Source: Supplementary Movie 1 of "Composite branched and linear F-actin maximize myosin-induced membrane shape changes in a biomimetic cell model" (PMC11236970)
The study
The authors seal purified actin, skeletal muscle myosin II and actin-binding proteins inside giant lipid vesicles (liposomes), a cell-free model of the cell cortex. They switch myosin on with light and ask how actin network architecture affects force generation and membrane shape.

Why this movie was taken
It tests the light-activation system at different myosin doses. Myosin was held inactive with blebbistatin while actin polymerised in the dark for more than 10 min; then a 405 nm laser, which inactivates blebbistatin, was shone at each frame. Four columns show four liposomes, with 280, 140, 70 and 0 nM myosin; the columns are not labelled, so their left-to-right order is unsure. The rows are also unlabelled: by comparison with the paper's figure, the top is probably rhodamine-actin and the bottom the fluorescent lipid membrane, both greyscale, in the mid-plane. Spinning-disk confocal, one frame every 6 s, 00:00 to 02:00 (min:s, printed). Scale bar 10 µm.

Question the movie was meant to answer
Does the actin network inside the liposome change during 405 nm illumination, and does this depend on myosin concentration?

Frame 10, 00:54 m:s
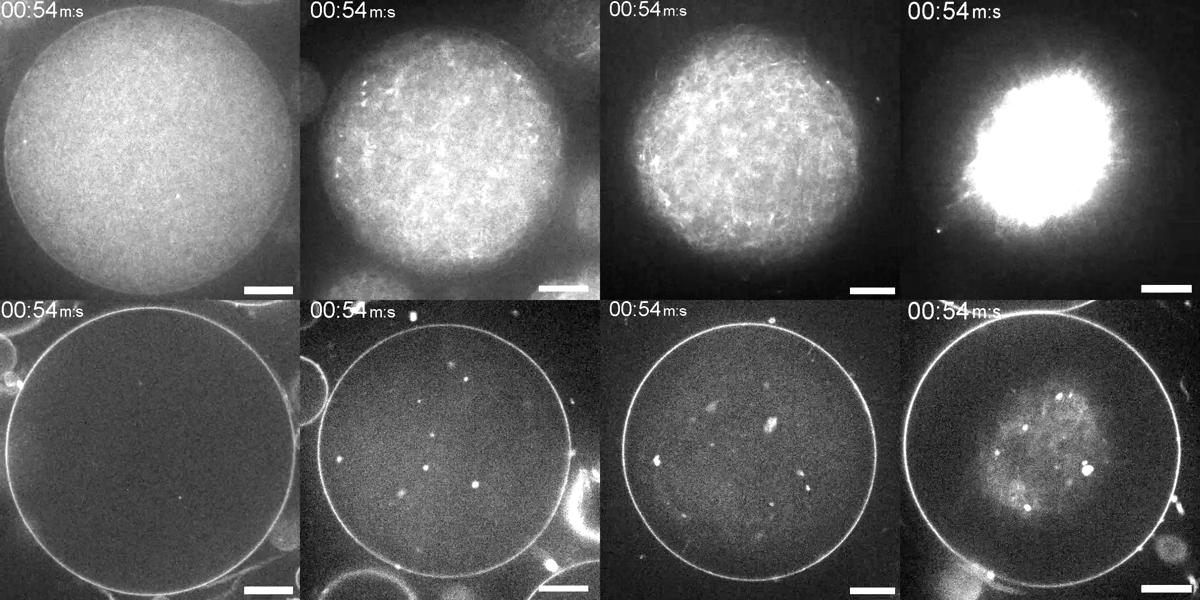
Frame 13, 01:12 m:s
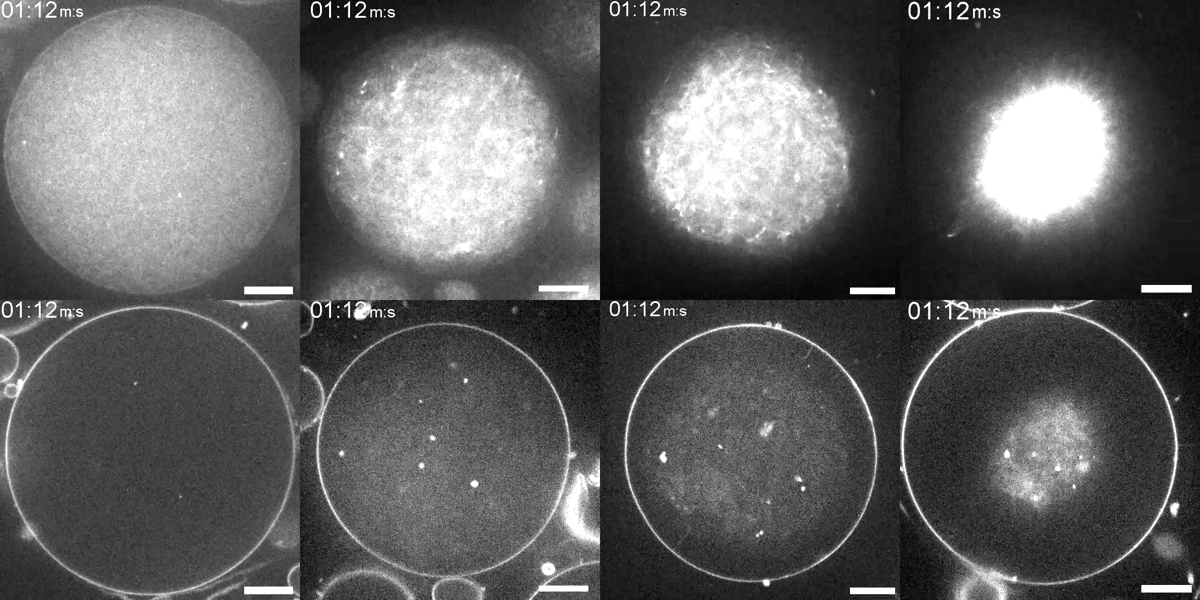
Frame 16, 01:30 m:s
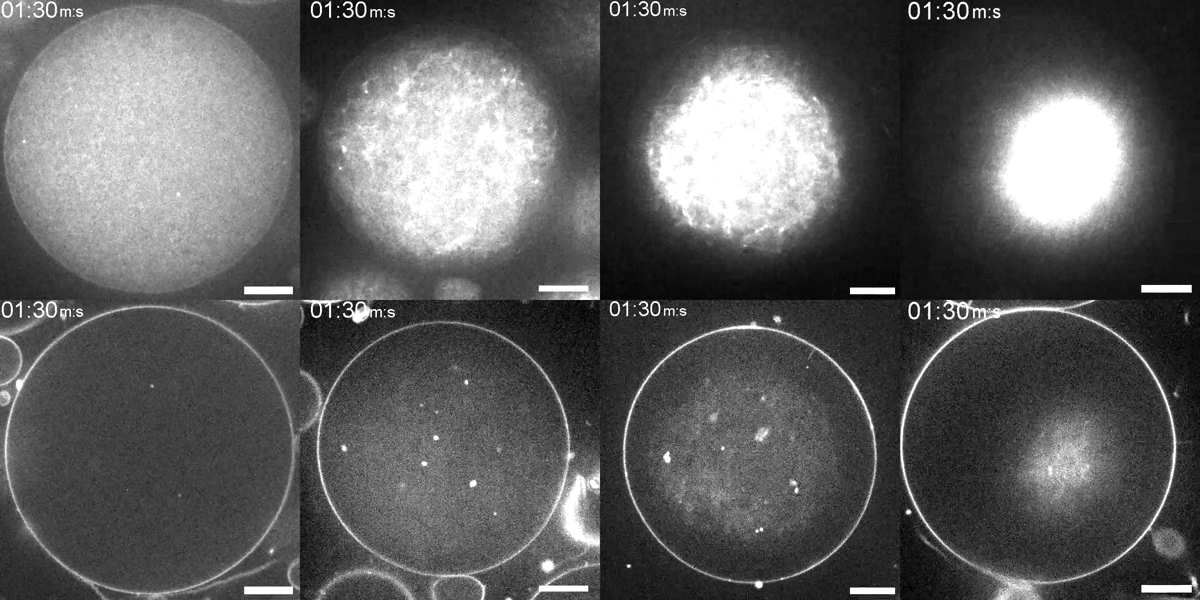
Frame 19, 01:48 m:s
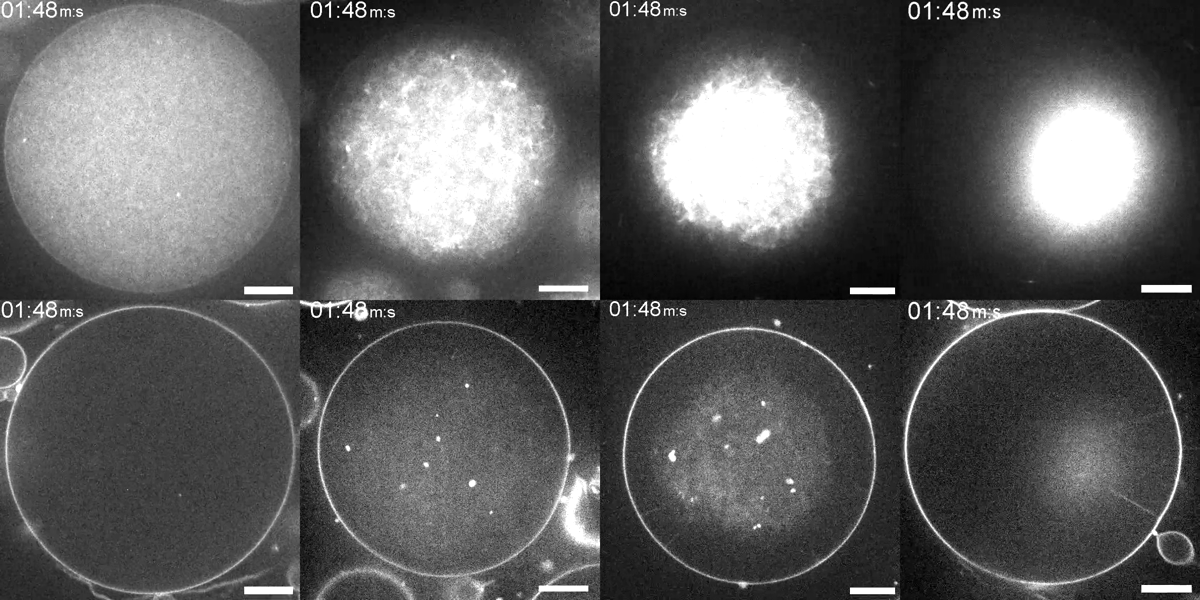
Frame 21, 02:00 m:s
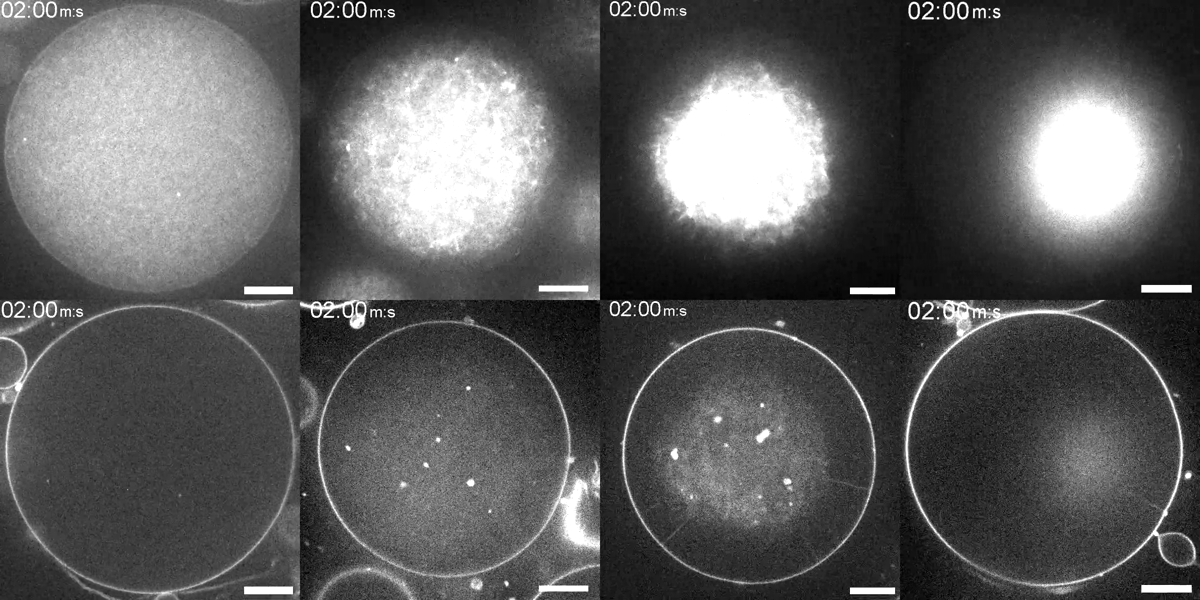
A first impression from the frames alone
Radial lipid strands span the gap as the network retreats, probably membrane tubes held by sparse actin attachments. Seen: a lipid strand is clear at 01:00, two reappear at 01:48, and four persist to 02:00, roughly radial, with no obvious actin counterpart while the bilayer stays round. Known: a point force on a bilayer draws out a thin tube without deforming the whole vesicle. Inference: contraction strips most actin from the membrane, and the few surviving links are drawn out into tubes, so the round outline hides local force transmission. Drift into focus could explain when some of them appear.

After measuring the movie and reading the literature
Lipid threads appear as enclosed actin gel retreats
In two artificial cells whose inner actin gel shrank strongly away from the membrane, thin straight lipid threads appeared in the gap while the membrane stayed round; one thread lengthened with the retreating gel as a pulled membrane tube would, but most did not show this clearly.

What could not be tested comes first: the movie has no z-stacks, cutting or linker control, so pulling and attachment are inferred. The one available test, whether thread length follows the gel margin, is positive for one of seven threads, briefly positive for another, and negative or unreadable for five.

The threads themselves are real. In the third liposome a detector finds none in nine frames before 00:54, then threads in 8 of the remaining 12 frames, with four at 01:54 and 02:00. It recovered 20 of 25 dim and 25 of 25 brighter artificial threads in the early frames, so their absence there is informative for straight, in-plane threads. Both strongly contracting liposomes have them (2 of 2); the weakly contracting and the myosin-free one do not, apart from puncta and one marginal hit. That is one liposome per dose, so no dose effect is claimed.

They are probably membrane tubes. They show in lipid with little actin, unlike the actin bundles that leak into the membrane channel of Movie 4. They carry 0.14-0.24 of the rim's intensity, too dim for a fold.

The best evidence for pulling is the first thread: over 24 s its end moves 22, 25, 27, 31, 32 px from the rim while the gel margin lies at 23, 25, 27, 28, 29 px. A second thread matches for three frames and then does not. Against this, one thread appears at about 10 um within a single frame, one in column 4 shortens while the margin is nearly still, and only one or two of the four threads at 02:00 reach the gel. Column 4 had a wide gap long before its clear threads, which appear as the image shifts. Focus or rotation therefore sets many onsets. Tubes made earlier by deliberate deflation and later revealed or straightened remain a serious rival.

The paper does not describe the threads. Fig. 1 shows the membrane only at time zero, Fig. 2 shows none, and Supplementary Fig. 1 has streaks that cannot be assigned. A reviewer asked about lipid nanotubes; the authors answered wrinkling, not nanotubes, for the mixed cortex. The four other movies opened do not test the idea fairly.

The nearest paper opened pulls nanotubes with actomyosin from outside vesicles. What remains new is the inward, enclosed version, in two liposomes, about 42% likely. Fast z-stacks and a linker titration would decide it.

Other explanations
1. Inward tubes made earlier by deliberate osmotic deflation or preparation, then straightened by the gel or cleared into view: about 30%. For: vesicles deflated, sucrose in/glucose out; deflation alone makes inward nanotubes; D's sudden full length. Against: 0 of 9 early column 3 frames show radial strands; A lengthens. Floppy or out-of-plane tubes would escape the detector, so not excluded.
2. Focus change or rotation: under 10% as the whole explanation, but likely for many onsets and losses. For: column 4 strands first appear when the fitted centre jumps from (133,143) to (143,147) and a neighbour changes from filled disc to ring; D appears within one frame; F shortens. Against: A's steady growth. Rim width did not measure focus.
3. Rhodamine-actin bundles leaking into the lipid channel: under 5%. Such bundles do appear in Movie 4's membrane channel, but are bright in actin there.
4. Membrane folds: under 5%; would be at least as bright as the rim, strands are 0.14-0.24 of it.
5. Noise or compression: under 2% for strands with z above 8; the weakest (E at 02:00, z 5.9; G, z 6.7) are less safe.

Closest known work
Nearest opened: PMC8832490 (passages): actin bound to the OUTER GUV membrane and pulled by surface motors extracts nanotubes tens of um long. Same: actomyosin pulls tubes from a GUV. Left as new: inward tubes, enclosed contracting gel, no engineered linker described.
PMC6081385 (passages): inward nanotubes below 200 nm on deflation, no cytoskeleton; same geometry, different drive, and the main rival here.
PMC5915599 (passages): encapsulated branched actin with myosin gives inward domains and fission; no radial tubes in the passages read.
PMC12139798 (keyword search), PMC8050101, PMC10043271: actomyosin in vesicles; no membrane tubes found by keyword.
PMC6301914 (passages): tubes in passive vesicles under hyperosmotic stress.
Recalled only, not found in searches: Simon 2019, Carvalho 2013, Loiseau 2016.

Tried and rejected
Length tracking as general proof of pulling: holds for A (5 frames), briefly for B, not for C-G. Two end-finding methods disagree on late A, C and E, so those lengths are not used. Actin bleed-through, fold and noise tested and disfavoured. Rim width as focus measure: uninformative. Column 4 actin spike at 127-142 deg, frames 9-15: matching lipid only once, not used. Cortex movies as negative control: unusable. Earlier statement that column 4 margins were comparable withdrawn: its saturated actin halo makes the margin unreliable.

